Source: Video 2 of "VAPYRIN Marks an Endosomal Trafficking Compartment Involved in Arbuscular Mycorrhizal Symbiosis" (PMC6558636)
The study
VAPYRIN is a plant protein required for arbuscular mycorrhizal symbiosis, in which fungi live inside root cells. The authors express fluorescently tagged VAPYRIN in several plants, alone or with markers for known cell compartments, and use confocal microscopy to study its location and behaviour.

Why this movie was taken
It is part of testing whether Arabidopsis thaliana, a species that does not form this symbiosis, is a suitable system for studying VAPYRIN. The plants are stably transformed with VAPYRIN-GFP; according to the text, roots are shown. Green is the GFP channel, reporting VAPYRIN-GFP; the paper says that part of the GFP signal can come from GFP cleaved off the fusion. Single panel, 10 frames; the clock at top left runs from 00:14 to 02:24, units not labelled but most likely min:s, about 14 s per frame. The lower part of the first frame is blank. The length of the white scale bar is not stated for the movie.

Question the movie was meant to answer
Where is the VAPYRIN-GFP signal in Arabidopsis root cells, and how does it behave over time?

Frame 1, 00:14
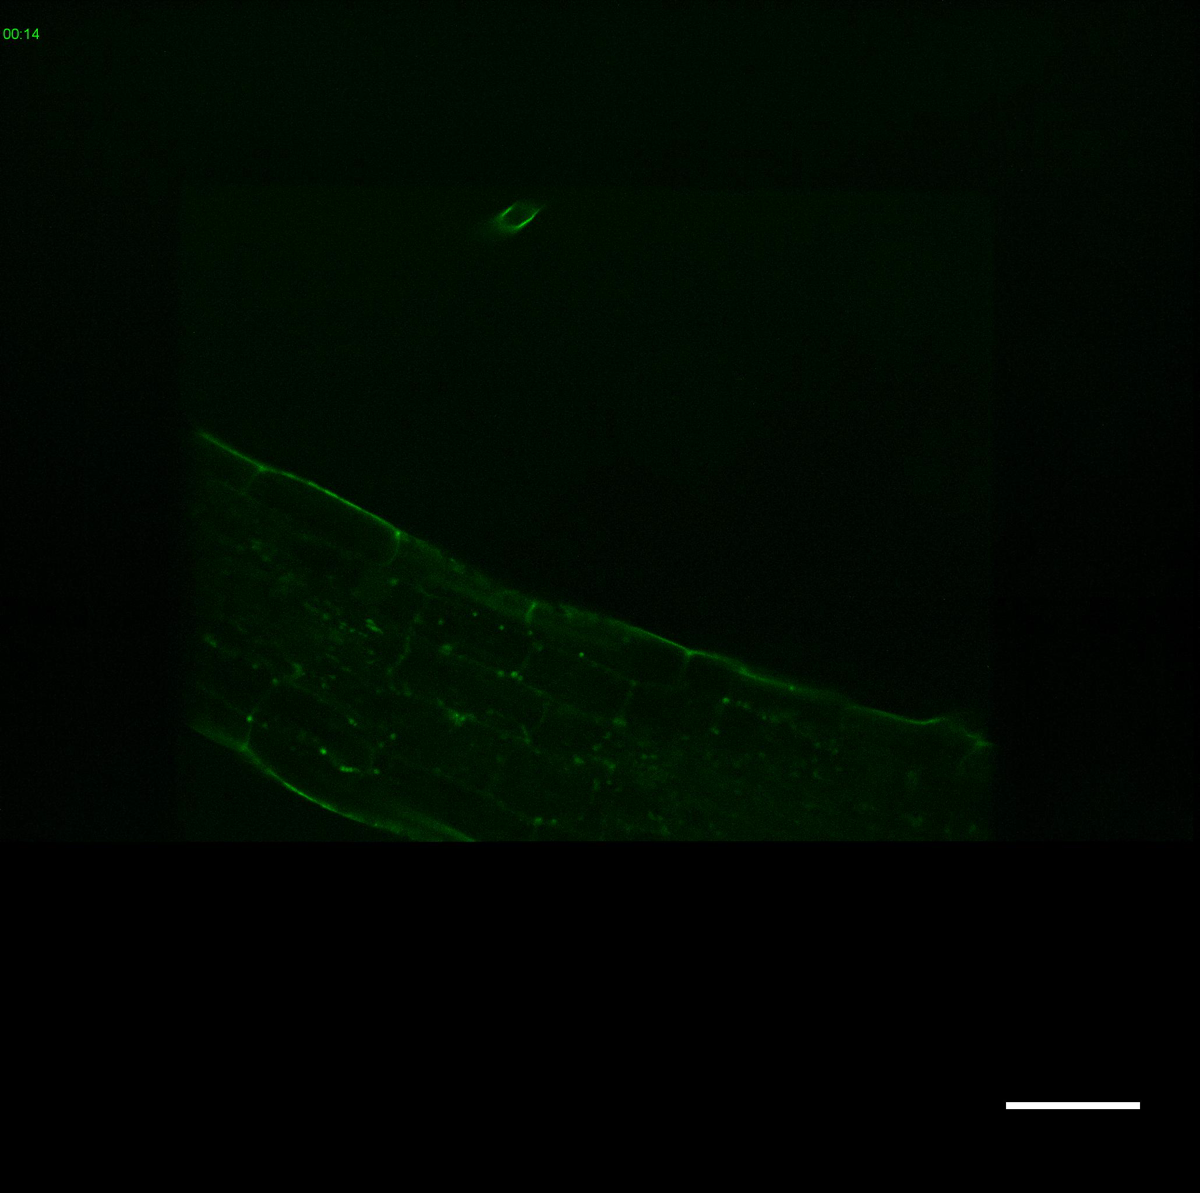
This is a living Arabidopsis root whose elongated cells lie in files along the organ. Mature root cells are usually filled by a large vacuole that squeezes the cytoplasm into a thin layer against the walls, where myosin motors drag organelles along actin. VAPYRIN combines a VAP-like domain, which in related proteins binds membrane-associated partners, with ankyrin repeats that also bind proteins. In host plants it is needed for the fungus to enter root cells and gathers in small bodies that are static or sometimes mobile, besides cytoplasm and nucleus. Whether they are endomembrane compartments is disputed: in Medicago they matched none of the endomembrane markers tested (PMC9445082). Arabidopsis lacks the symbiosis and VAPYRIN itself, so the movie asks whether such bodies still form, and move, with no fungus or symbiosis-specific partners.

VAPYRIN-GFP is already concentrated in many discrete dots, scattered through the cells and often beside their borders, with a short row of them in one cell near the lower flank. Most cell interiors are dark, as expected if vacuoles exclude the protein, but one evenly faint, rounded area in a cell under the upper flank may be a nucleus holding the fusion or cleaved GFP. Fainter signal outlines the cells and is strongest along the root surface; it could be cortical cytoplasm, plasma membrane, or wall autofluorescence. The dots could be membrane compartments or protein assemblies, and one frame cannot show whether they move.

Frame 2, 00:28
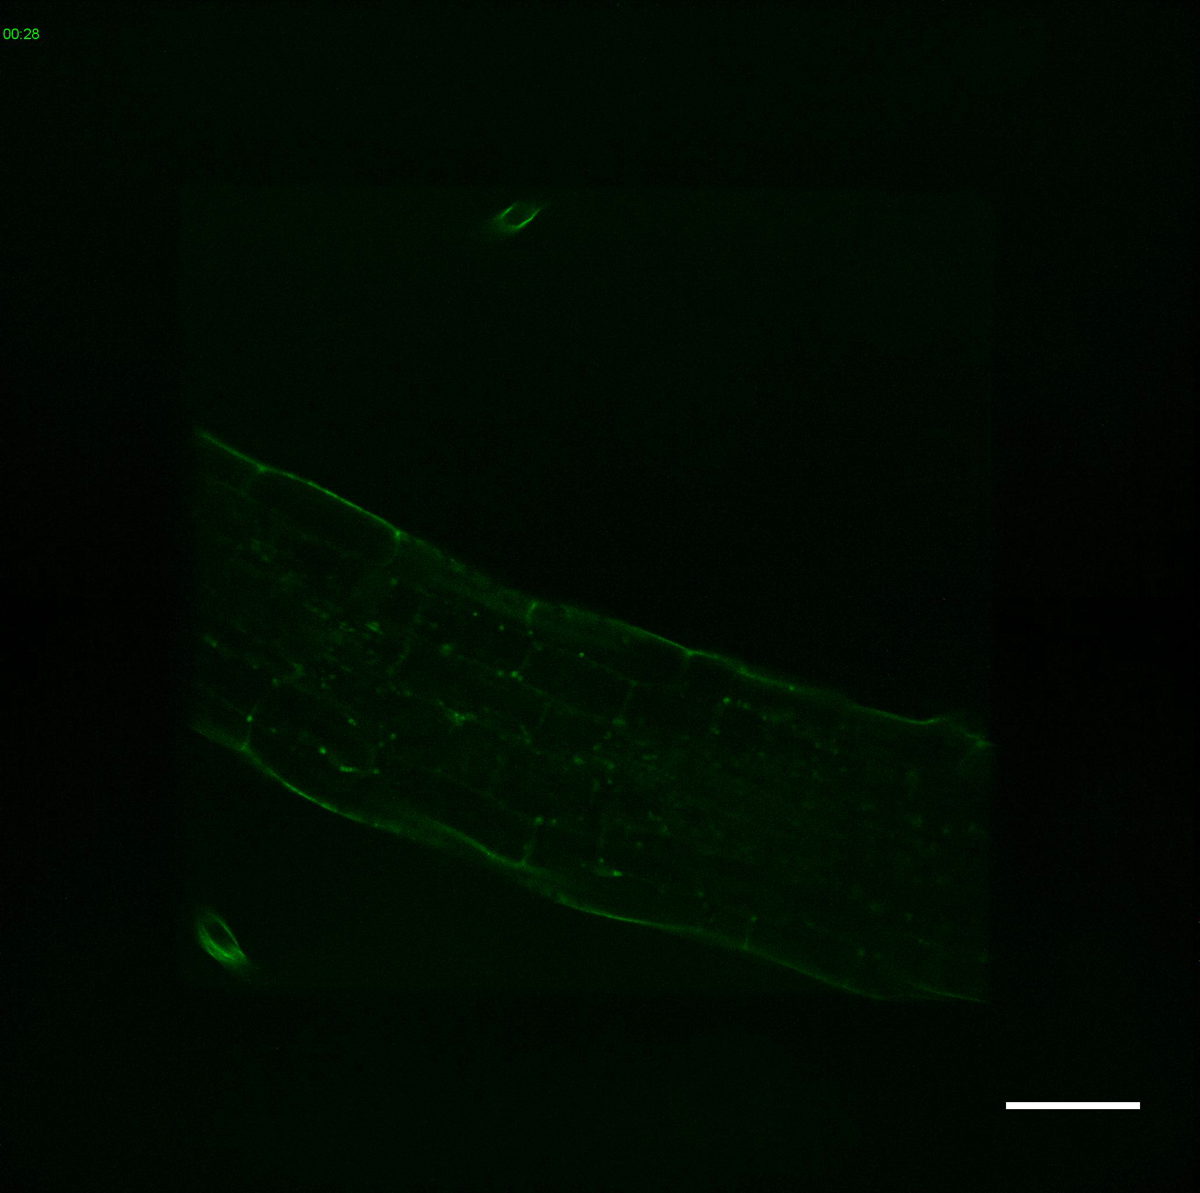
Most VAPYRIN-GFP bodies stay where they were over these 14 s, so they appear to be held in place or confined rather than carried by streaming. The row of dots in the cell near the lower flank keeps its spacing, as do the dots beside the cross-walls and the clump where cell files meet. In tobacco leaf cells, Golgi bodies and other organelles average 0.6–1.5 µm/s (PMC4591342) and would have left these positions. Tethering to the cortex, endoplasmic reticulum or a neighbouring organelle could hold them, but so could aggregation or sluggish cytoplasm. A weaker dot near the outer files behaves differently: sharp in the first scan, it is now blurred and slightly displaced, as if a small body had moved sideways and in depth. The whole root also dims somewhat, probably bleaching or a scan difference, so fading alone does not show movement.

The now complete scan shows similar dots along the opposite flank, so the pattern spans the root. The hollow profiles outside are probably root hairs cut across, with signal at their edges; they would place this in the mature, vacuolated zone.

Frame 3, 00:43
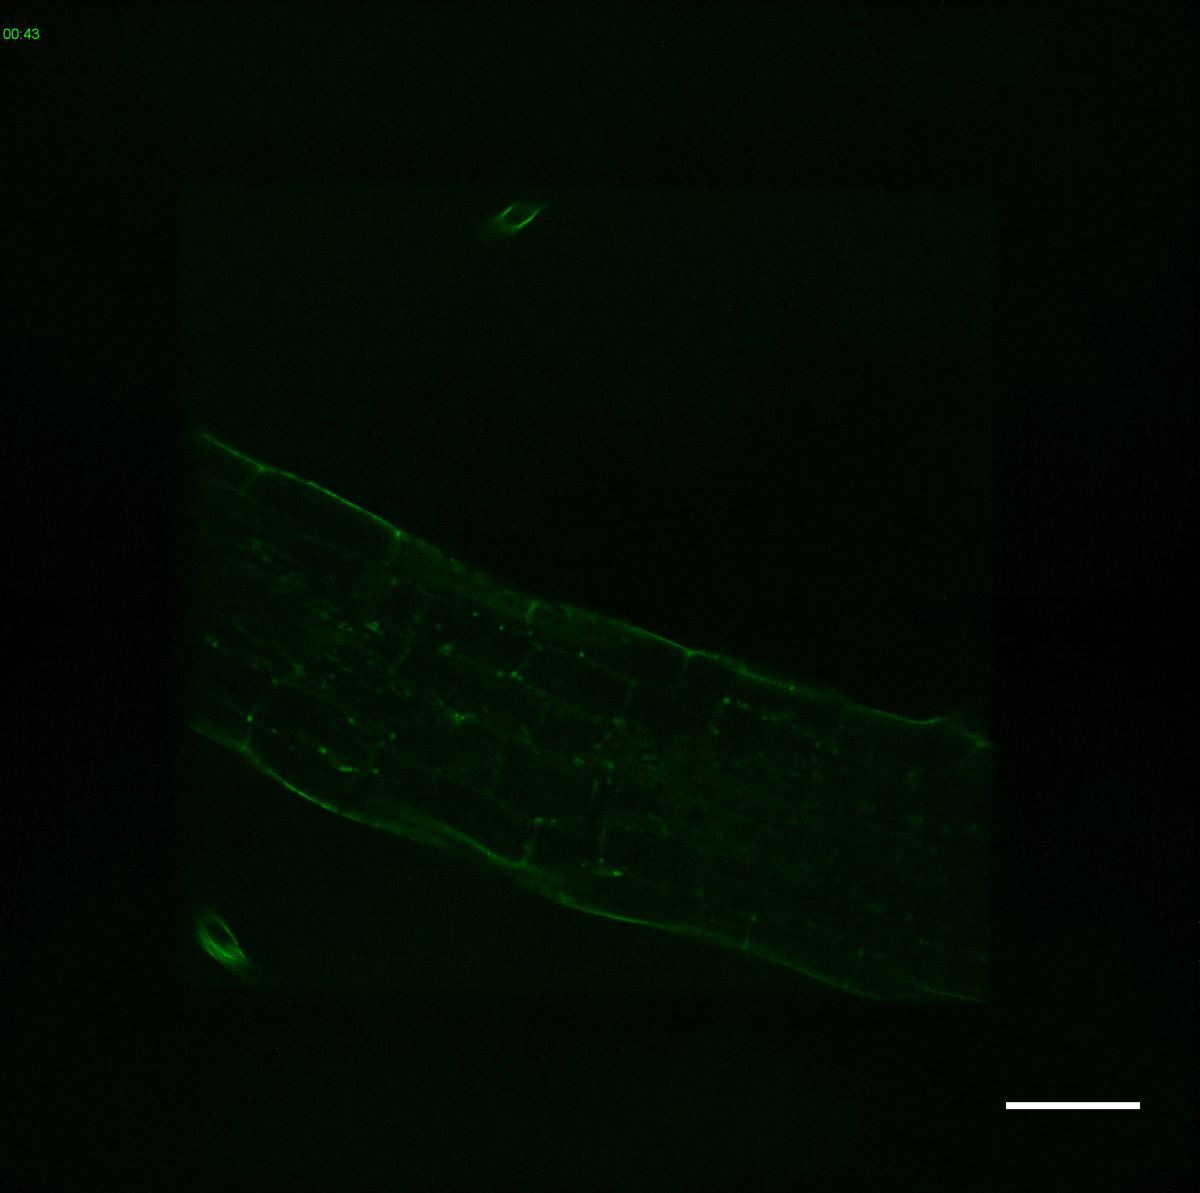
Most VAPYRIN-GFP bodies have now kept their places for about 29 s, which strengthens the case for confinement over continuous transport. Dots beside the cross-walls, isolated dots in the outer cell files and the clump between files all return to nearly the same spots. Even when the cytoplasm streams, bodies anchored to cortical endoplasmic reticulum or the plasma membrane could stay put; stable aggregates would too, so stillness alone does not identify them.

In the cell near the lower flank, a faint thread joins the bodies of the row, so they probably share one thin layer or strand of cytoplasm beside the vacuole. The elongated body there changes its outline slightly but does not travel along the thread. Near the outer files, the weak, blurred dot has shifted again, partly back toward its starting place, while its sharp neighbours have not moved. A whole-root focus change would have affected them all, so a small, loosely held body probably wanders there. No body makes a directed run, and 14 s between frames could miss brief ones.

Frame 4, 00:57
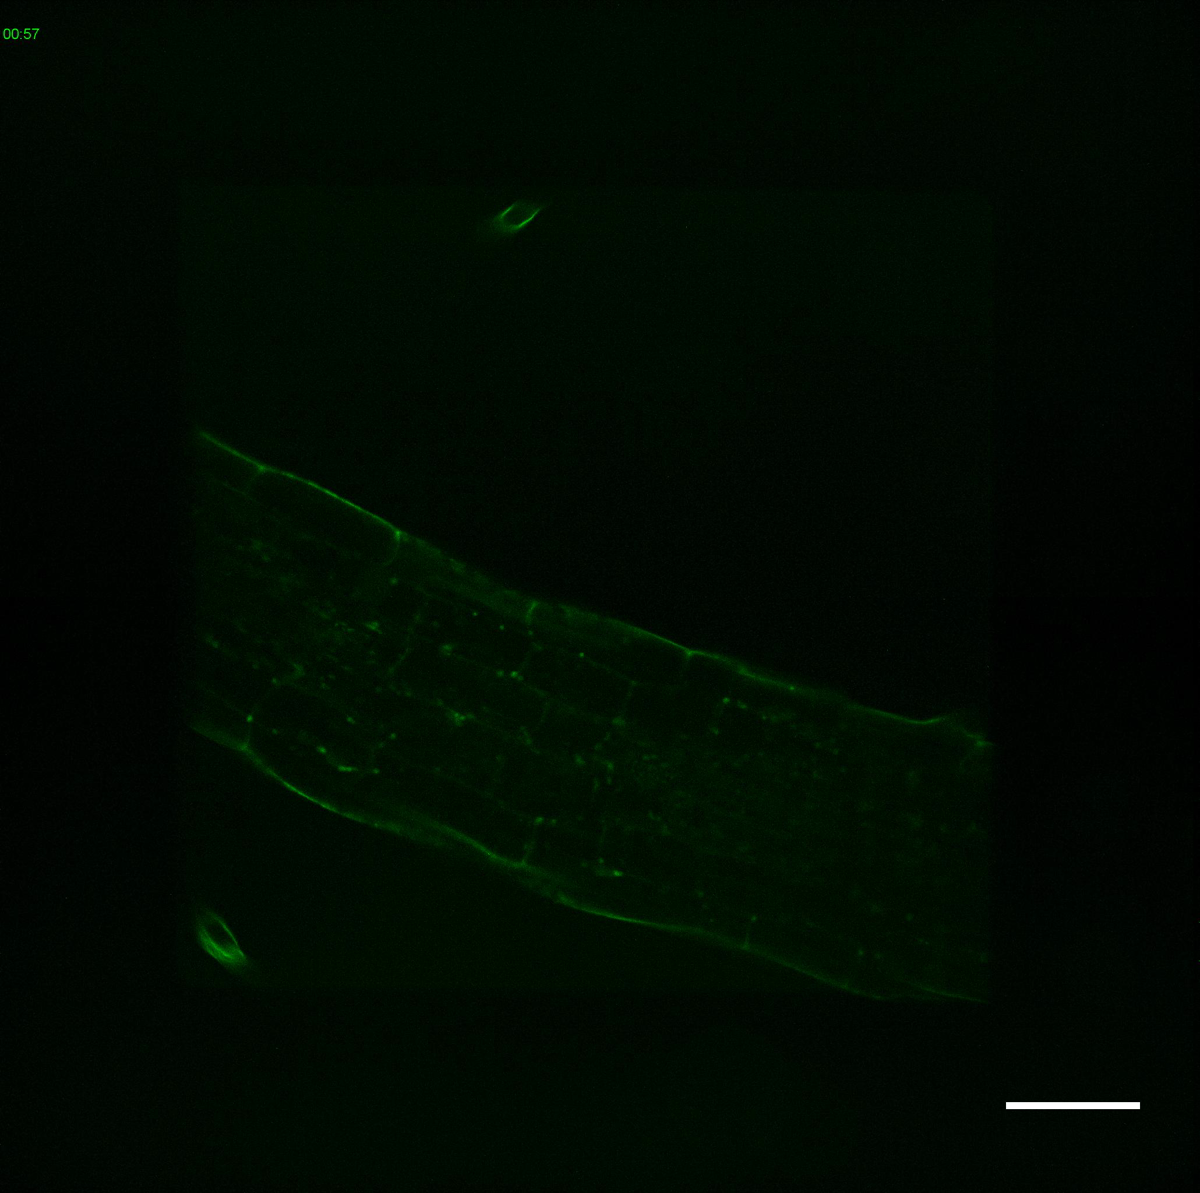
Most VAPYRIN-GFP bodies remain confined, now for about 43 s, but one has begun to move. The four bodies in the row near the lower flank keep their positions and spacing, as do the close pair beside a cross-wall, the clump between cell files and the isolated dots in the outer files. Neighbouring bodies that keep a fixed spacing are hard to reconcile with free drift in streaming cytoplasm, so something structural probably holds each one. A stable anchor to cortical endoplasmic reticulum or the plasma membrane would do this, but so would an aggregate lodged in thin cytoplasm.

Along the opposite border of the cell that holds the row, a two-lobed body that had hardly moved slips a short way along the border, away from the cross-wall at the row's end. The row stays put, so the root has not shifted; a slow pull or creeping cytoplasm could move it. The elongated body in the row has neither split nor moved along its faint thread. Among the inner files most weak speckles and dashes are still recognisable, with one small cluster spreading out, and the blurred dot near the outer files has shifted again.

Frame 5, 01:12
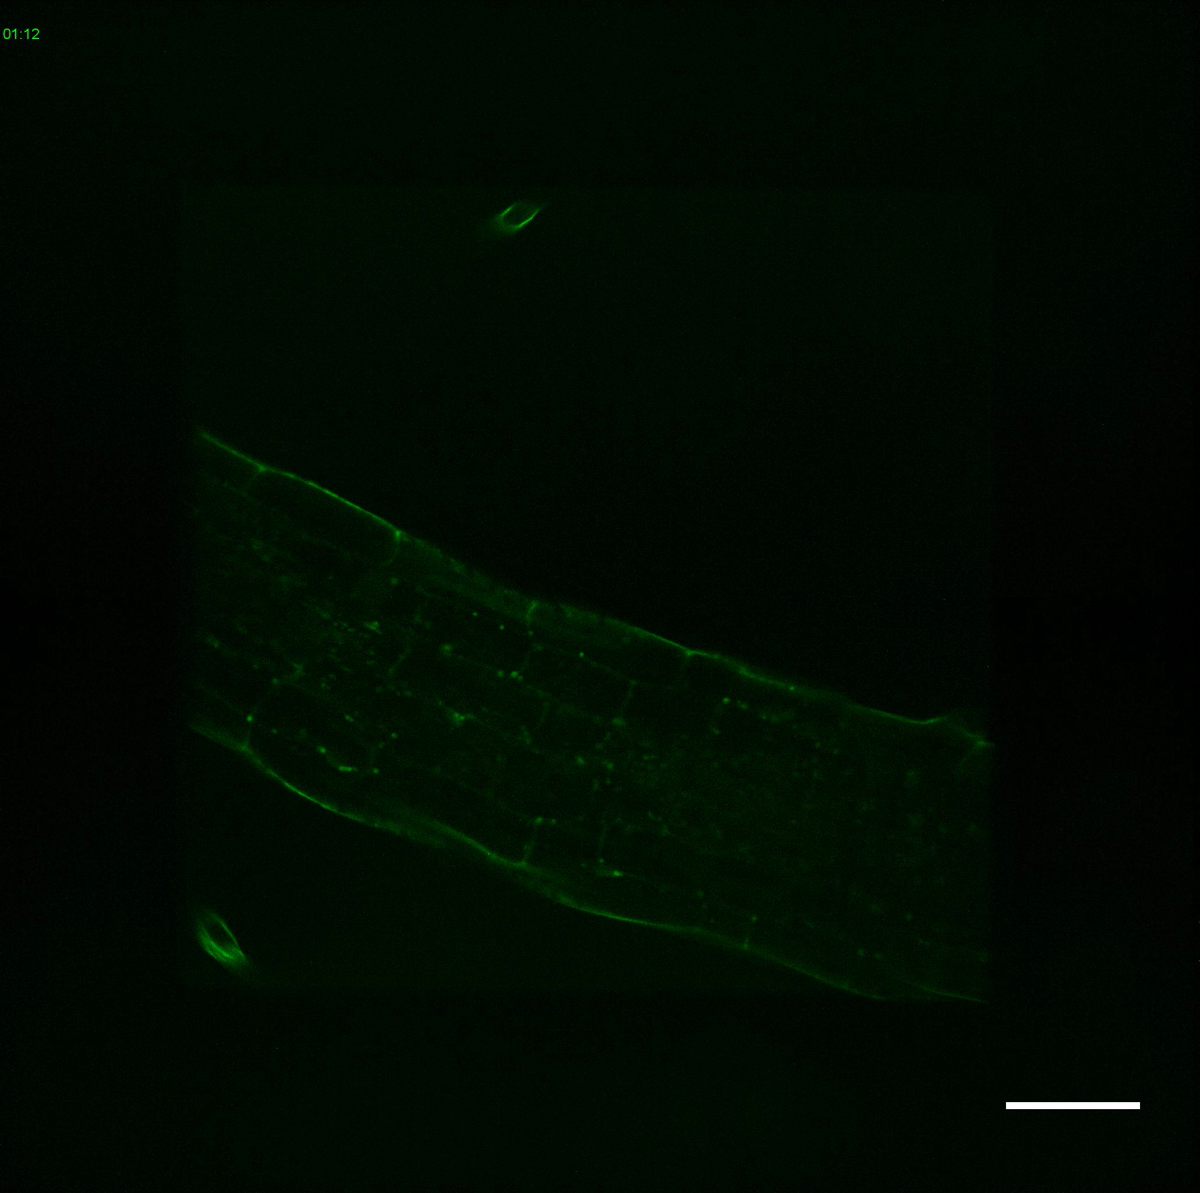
The root cells still hold their larger VAPYRIN-GFP bodies in place, now for about 58 s. Each body in the row near the lower flank, the close pair beside a cross-wall and the clump between files returns to essentially the same spot. The elongated body looks slightly more two-lobed, but its ends have not separated, so this is not evidence of division.

The two-lobed body on the opposite border of the row's cell has crept on in the same direction, both lobes together. It covers under 2% of the scale bar per scan; if the bar is 50–100 µm, as a root two bars wide suggests, that is about 0.1 µm/s or less, far below usual myosin-driven streaming. Slow drift of the local cytoplasm or a hindered motor could produce it. The weaker speckles of the inner files mostly keep their pattern: the same short dashes recur, so they are elongated or paired bodies rather than blur from fast movement, and only some are slightly displaced. The blurred dot near the outer files has moved toward the cell border, so mobility is real but limited to a few bodies.

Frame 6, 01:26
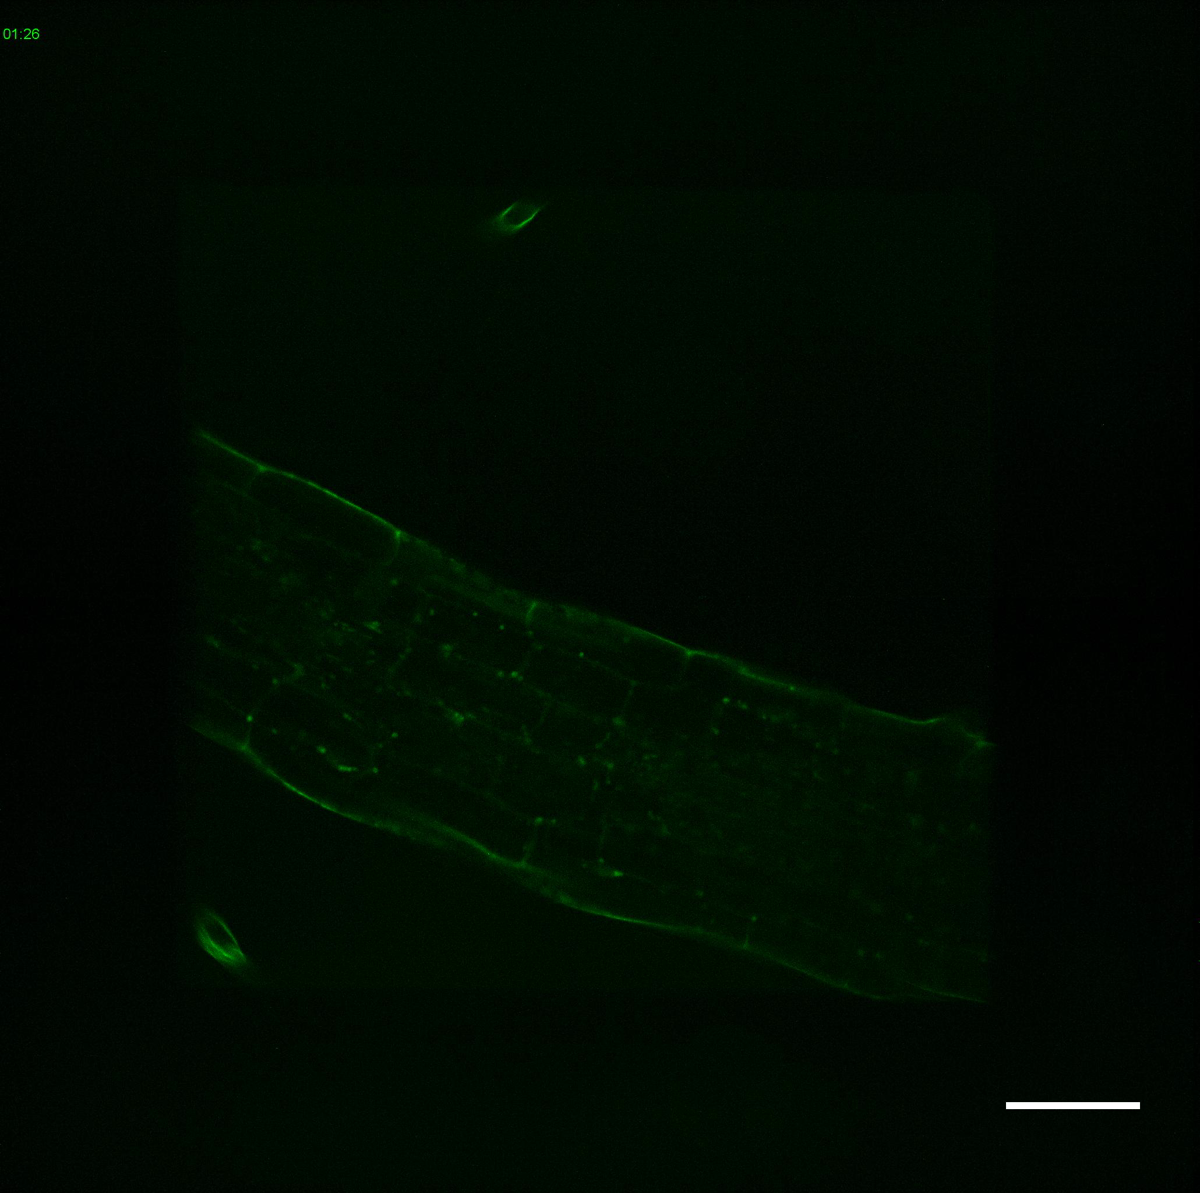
The larger VAPYRIN-GFP bodies remain confined after about 72 s: the row near the lower flank, the close pair by a cross-wall and the isolated dots in the outer files all keep their places and spacing. The elongated body in the row has neither separated nor travelled, so its two-lobed look was probably not the start of fission. Beyond the row, two fixed dots sit on the faint line from its last body as before, suggesting that they share a continuous layer of cytoplasm, possibly along a cell border.

The two-lobed body on the opposite border keeps creeping the same way at a similar slow pace, so it is making a sustained, directed movement past stationary neighbours. Near the outer files, a dot is sharp again, a short way from where the blurred one lay. It is probably the same small body, back in the optical plane after wandering sideways and in depth. Its changes of direction suggest loose confinement rather than transport along a track. The speckles and dashes of the inner files are largely where they were.

